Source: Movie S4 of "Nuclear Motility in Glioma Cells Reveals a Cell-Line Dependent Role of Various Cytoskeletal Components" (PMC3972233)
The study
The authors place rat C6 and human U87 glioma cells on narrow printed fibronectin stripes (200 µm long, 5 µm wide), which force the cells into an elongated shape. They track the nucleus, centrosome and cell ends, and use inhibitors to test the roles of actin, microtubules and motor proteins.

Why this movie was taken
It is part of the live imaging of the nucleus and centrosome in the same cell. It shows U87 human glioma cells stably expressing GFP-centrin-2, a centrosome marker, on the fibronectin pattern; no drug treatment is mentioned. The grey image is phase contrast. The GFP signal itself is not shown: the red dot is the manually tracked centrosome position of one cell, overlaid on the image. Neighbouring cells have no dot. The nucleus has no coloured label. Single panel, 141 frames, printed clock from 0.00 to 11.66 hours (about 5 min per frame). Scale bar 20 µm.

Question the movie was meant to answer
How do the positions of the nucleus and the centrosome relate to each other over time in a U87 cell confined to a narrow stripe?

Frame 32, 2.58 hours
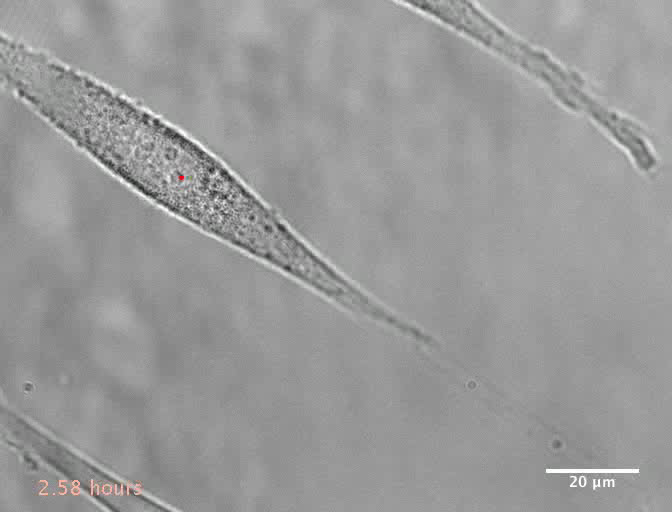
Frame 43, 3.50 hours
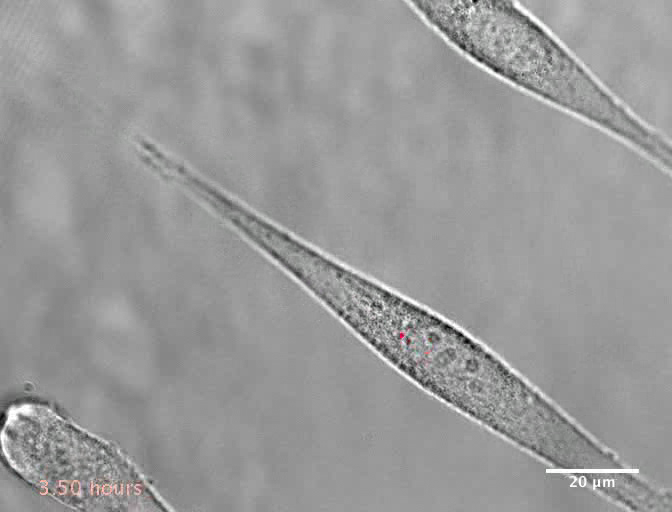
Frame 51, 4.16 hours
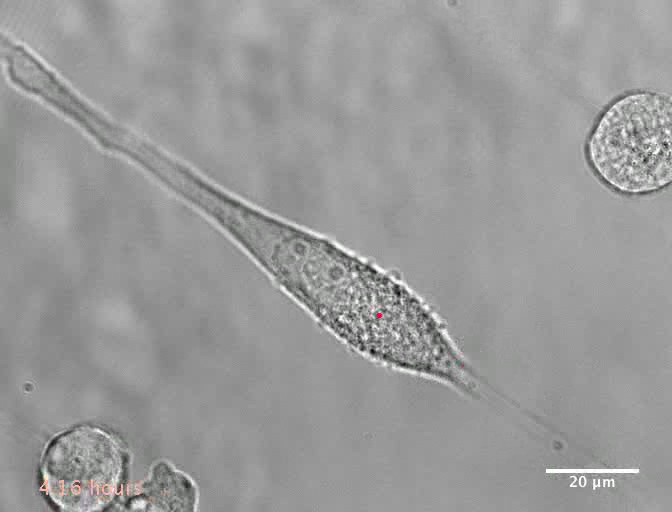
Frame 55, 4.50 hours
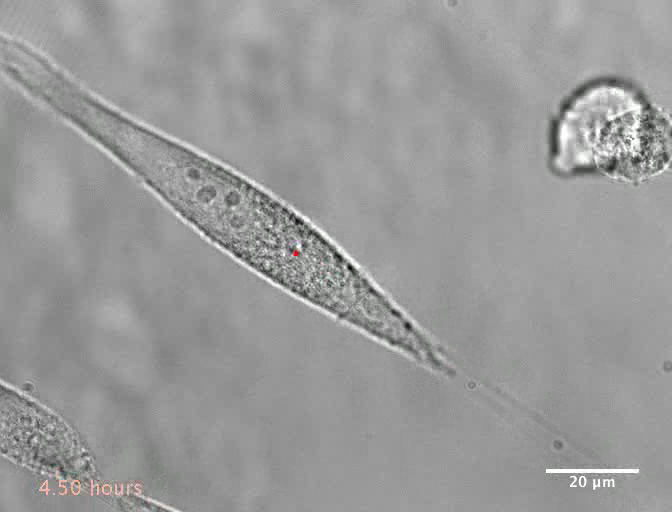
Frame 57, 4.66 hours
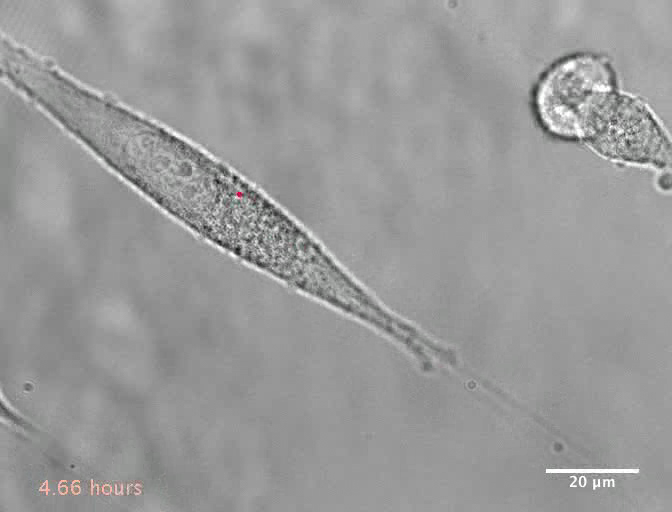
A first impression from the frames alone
The centrosome moves to the side of the front that is about to fail, so it may mark the future rear. Seen: while the old front is still extended, the centrosome repeatedly passes the nucleus toward that front, and the nucleus stalls or creeps back (frames 20-21, 45-49, 61, 73, 99-101, 128-129). The front then recoils, or in the last cycle the body simply drifts away. Established: centrosomes are often described as front-orienting, although rear positions are known on 1D tracks. Inference: centrosome passage predicts reversal by roughly 5-25 min. It may deliver a front-weakening input, for example by changing microtubule density and RhoA activity. Alternatively, it may be an inertial read-out of a nucleus that has already received the reversal signal. Tail regrowth alone predicts reversal poorly (withdrawn regrowths near frames 53-55), so the centrosome crossing may be the better predictor.

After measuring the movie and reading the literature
Centrosome trails the nucleus at most reversals
In one brain-tumour cell shuttling along a narrow stripe, the centrosome often ends up on the side of the failing front, mostly because the nucleus stops or turns back while the centrosome is still catching up, and the source paper already plots that order.

Two tests come first because they are missing. Whether the centrosome causes the front to fail needs centrosome removal, and whether the pattern is general needs more tracked U87 cells. Neither can be done from this movie. Everything below is ten half-cycles of one cell.

The first reader saw the centrosome pass the nucleus towards the front that is about to fail, 5-25 min ahead. I detected the authors' dot in every frame and read the nucleus from its nucleoli in straightened images. The crossing leads front loss by 10-25 min in five of ten half-cycles and by a single frame in one. In two it has no lead, and in two it is 50-65 min early, one of these without any recoil. The list given by the first reader left out the cases with little or no lead, and some that fit. The sighting is partly right; as a predictor it is irregular.

The order of events mostly goes against the centrosome as marker or cause. With the front still attached, the nucleus had turned before the crossing in six of ten half-cycles, one of them only weakly once reading error is included; in two the centrosome was first, and in two the recoil itself made the crossing. Over the whole track the centrosome follows by about 10 min (r=0.96). A mock centrosome, simply the nucleus delayed by two frames, gives leads within 10 min of those observed in eight of nine recoils. Lag is therefore enough for most of the pattern. It does not explain the overshoot of up to 25 µm or the two centrosome-first cases.

In the C6 movie, with real centrin signal, the crossing follows the nuclear turn at two of three turns. At the third the spot leaves view and reappears on the other side, so the opposite order is possible.

The dot is a hand-made track. It jumps 17-23 µm in one step three times and is implausible at frame 74. Both centrosome-first cases start with such a jump, but so does one case on my side.

The source paper already reports nucleus-first turning (55% against 6% in U87) and says centrosome position is not a key predictor; its Fig 4D plots crossing curves and its Fig 8 draws the centrosome shifting forward around reversal. Timing against recoil is the only addition, and it is small. What stops the nucleus remains unknown, and a modest centrosome bias is not excluded.

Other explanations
1. The centrosome instructs front failure (first reader). For: clear 10-25 min lead in 5 of 10, and it lies more than 2 µm on the doomed side at the last frame before 6 of 9 recoils (one of these is the doubtful f74 dot). Against: no lead in 2 of 10, one frame in 1, the front survives 50 min in 1, and no recoil at all in 1; nucleus first in 6 of 10. The deciding test, centrosome removal, cannot be run. About 7%.
2. A shared cause (stripe end, tail regrowth, tension) stops the nucleus and later detaches the front. Compatible with the lag account and not separable from it. Tail regrowth often seems to start before the crossing in the strips (by eye), but some regrowths are withdrawn (f43-45, f94-95) and the automatic tip test failed, so this is untested.
3. Manual-track error. Both centrosome-first cases begin with a 19-23 µm jump of the dot, but so does f45, which I count for the lag account. About 12% as the main cause of the crossing times.
4. Late in the movie the dot may follow one of two separated centrosomes; granules lie at both ends of the nucleus (f93-99, f113-141). Untested, about 3%.

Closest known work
Nearest opened: PMC3972233 (source): same cell line and measurement, nucleus first, centrosome lags. What is left as new is only the crossing-to-recoil timing in one cell, which lag nearly reproduces.
PMC3009746 (passages): laser removal of the centrosome in U2OS and PtK2 cells causes loss of polarity after 30-90 min, so the centrosome can matter for polarity; no stripe oscillation, no crossing timing.
PMC9179490 (passages): rearward centrosome in migrating Dictyostelium; no stripe reversal of this kind.
PMC7153896 (passages): quasi-periodic reversal of MDA-MB-231 on microlanes, nucleus tracked; no centrosome in the passages returned.
From memory only, untested: Zhang & Wang 2017 (Mol Biol Cell), centrosome near the future rear on adhesive strips. The id I recalled is not in the open collection and searches did not find it.

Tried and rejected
Automatic cell-tip finder: missed thin tails, not used. Texture kymograph: saturated over the body, not used. My first count, nucleus first in 7 of 10, cut the search at front loss and included f9, where the recoil itself makes the crossing; replaced by 6 of 10 with the front attached after jitter. My first statement that C6 always crosses after the turn is narrowed to 2 of 3 turns.

